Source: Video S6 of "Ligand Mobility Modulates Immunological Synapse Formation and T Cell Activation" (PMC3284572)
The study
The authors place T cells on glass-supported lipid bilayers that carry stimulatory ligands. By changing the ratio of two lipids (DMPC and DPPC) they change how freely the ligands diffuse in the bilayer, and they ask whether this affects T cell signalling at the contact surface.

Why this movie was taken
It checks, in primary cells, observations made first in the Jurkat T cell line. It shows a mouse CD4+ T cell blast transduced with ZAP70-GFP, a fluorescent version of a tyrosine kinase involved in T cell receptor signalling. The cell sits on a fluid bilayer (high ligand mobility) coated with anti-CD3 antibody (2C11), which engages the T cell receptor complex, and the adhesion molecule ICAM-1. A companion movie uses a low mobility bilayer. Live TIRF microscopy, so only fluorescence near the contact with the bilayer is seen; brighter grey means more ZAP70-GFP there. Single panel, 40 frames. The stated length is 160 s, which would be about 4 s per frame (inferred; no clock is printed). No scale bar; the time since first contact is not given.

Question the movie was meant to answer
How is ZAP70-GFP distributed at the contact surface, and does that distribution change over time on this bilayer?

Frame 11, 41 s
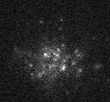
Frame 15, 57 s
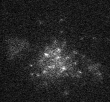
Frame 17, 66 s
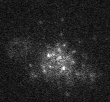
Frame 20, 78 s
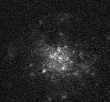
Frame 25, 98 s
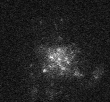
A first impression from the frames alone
Inward movement may come as one cell-wide pulse after flank spreading. The notes treat transport as selective and cluster-by-cluster, but several independent movements fall in one window of about 57-82 s. The left-hand cluster makes most of its advance, right-flank clusters move in together until about 66 s, the outlying upper spot resumes, and two lower-left clusters probably merge by 78 s. Just before this, membrane spreads on both the left and right flanks (45-62 s) and then withdraws. Clusters on opposite sides share no local cause, so a brief global contraction or a spread-contract cycle is a plausible inference. Steady local actin flow would not predict this synchrony. Actin and myosin are unlabelled, and only one clear pulse is seen.

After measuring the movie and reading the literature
T cell clusters show no shared inward pulse
In one mouse T cell, ZAP70 clusters drift inward at different times on different sides: only 3 of the 10 moving clusters that can be followed through the proposed 57-82 s window are fastest in it, so a cell-wide pulse is not supported.

First, what went against the proposal or cannot be tested. The shuffled-time test of cluster speed and the quadrant synchrony test both failed, and the cause is untestable here, because actin and myosin are unlabelled and there is one primary cell on this bilayer.

The proposal was that clusters on opposite sides of a mouse T cell moved inward together at about 57-82 s, just after the flanks spread. Several pieces are seen. Both flanks do brighten together at frames 14-17 and both fall back by 20-22; afterwards the left vanishes and the right spreads again. The left-hand central cluster is fastest at frames 15-20, and two right-hand clusters start at 15-16. The stage is stable.

The shared pulse is not seen. Of 10 moving clusters followed through the window, three are fastest in or overlapping it, five before and two after. The upper outlying spot, offered as part of the pulse, is fastest at frames 8-13 and nearly still for frames 17-21. At least four bright clusters never move. Flow in the lower half of the cell is near zero in the window. The lower-left merger is uncertain, since one spot moves away and fades.

Pooled speed in the window does not exceed that of time-shifted tracks (p=0.22). Quadrant flow curves average a correlation near -0.1 whatever centre, filter or orientation is used. The same test finds r=0.81 in Video S2, a Jurkat cell contracting from all sides, and just detects a synthetic contraction of 0.3 px/frame in this movie. A weaker pulse could escape.

Some measurements lean the other way. Single quadrant pairs correlate at 0.33-0.37, though not once all pairs are allowed for. At the strictest threshold the flanks are nearly correlated (p=0.06). Upper-left flow peaks in the window after a lull, and one flow version has the window above the early spell. These fit a regional speed-up at most.

The best reading is ordinary: clusters move in one by one, faster in the first half of this movie and slower once gathered, beneath an active edge. That actin flow drives this is inferred from the literature, and mixed directions are known in primary T cells. The source paper already reports inward transport, pooled over time, and actin contraction after spreading in Jurkat cells. Nothing new remains. For contraction synchrony, S2 is the movie to use.

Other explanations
1) Brief cell-wide contraction at 57-82 s (about 6%). For: joint flank spreading at 14-17; three mobile clusters on left, right and top fastest near the window; upper-left and right flow rise after a lull (0.15 to 0.56; 0.06 to 0.38). Against: 5 of 10 spanning tracks faster earlier; lower half does not join (down -0.06, lower-left 0.06 in the window, lower-left highest in the lull at 0.48); stationary clusters; pooled p=0.22. A contraction below about 0.3 px/frame is not excluded.
2) Two loose spells (frames 6-12 and 16-21) with a lull, in part of the cell (about 14%). For: track maximum p=0.02, raw SD p=0.04; lull present in right and upper-left. Against: detrended SD p=0.06; window minus lull 0.13 px/frame, 95% -0.09 to 0.34; not shared by all quadrants.
3) Stage drift: excluded by the fixed spots. Focus: unlikely, as core light changes smoothly.
4) Selection of clusters by the reader: probable reason for the impression (inference).

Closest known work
Nearest: PMC3284572 (opened): same movie; inward cluster transport in primary cells, and spreading followed by actin contraction in Jurkat over minutes. It has no short pulse. Nothing is left as new once the pulse fails.
PMC2912367 (opened, passages): Jurkat TCR clusters carried by actin flow that slows toward the centre; same transport, no pulse in the passages read.
PMC5560663 (opened, passages): actomyosin arcs and TCR cluster transport in primary mouse CD8 cells; same candidate machinery, no synchronous pulse in the passages read.
PMC12936205 (opened, passages): about 40% of motile TCR clusters move outward in primary T cells; compatible with mixed directions here.
PMC2581916 (not opened; search listing): periodic contractions late in fibroblast spreading.
PMC3421155 (not opened; search listing): myosin IIA in mouse CD4 synapses.

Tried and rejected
Tests the claim needed and their outcome: drift by fixed spots (passed); quadrant synchrony (failed); shuffled-time test of window speed (failed, p=0.22); flank comparison (mixed); positive controls (S2 and synthetic). Cannot be run: F-actin or myosin reporter, blebbistatin, second primary cell on a fluid bilayer, longer movie.
Corrected on rechecking: I had said the right flank does not withdraw; at stricter thresholds it partly does (526 px at frames 14-17, 329 at 20-22, then 405 and 531). I had also said most of the population was fastest before the window; it is 5 of the 10 tracks that can be compared. Also tried: kymographs, sector bootstrap. Automatic tracks in the dense centre may swap identities. Speeds stay in pixels: no scale bar.

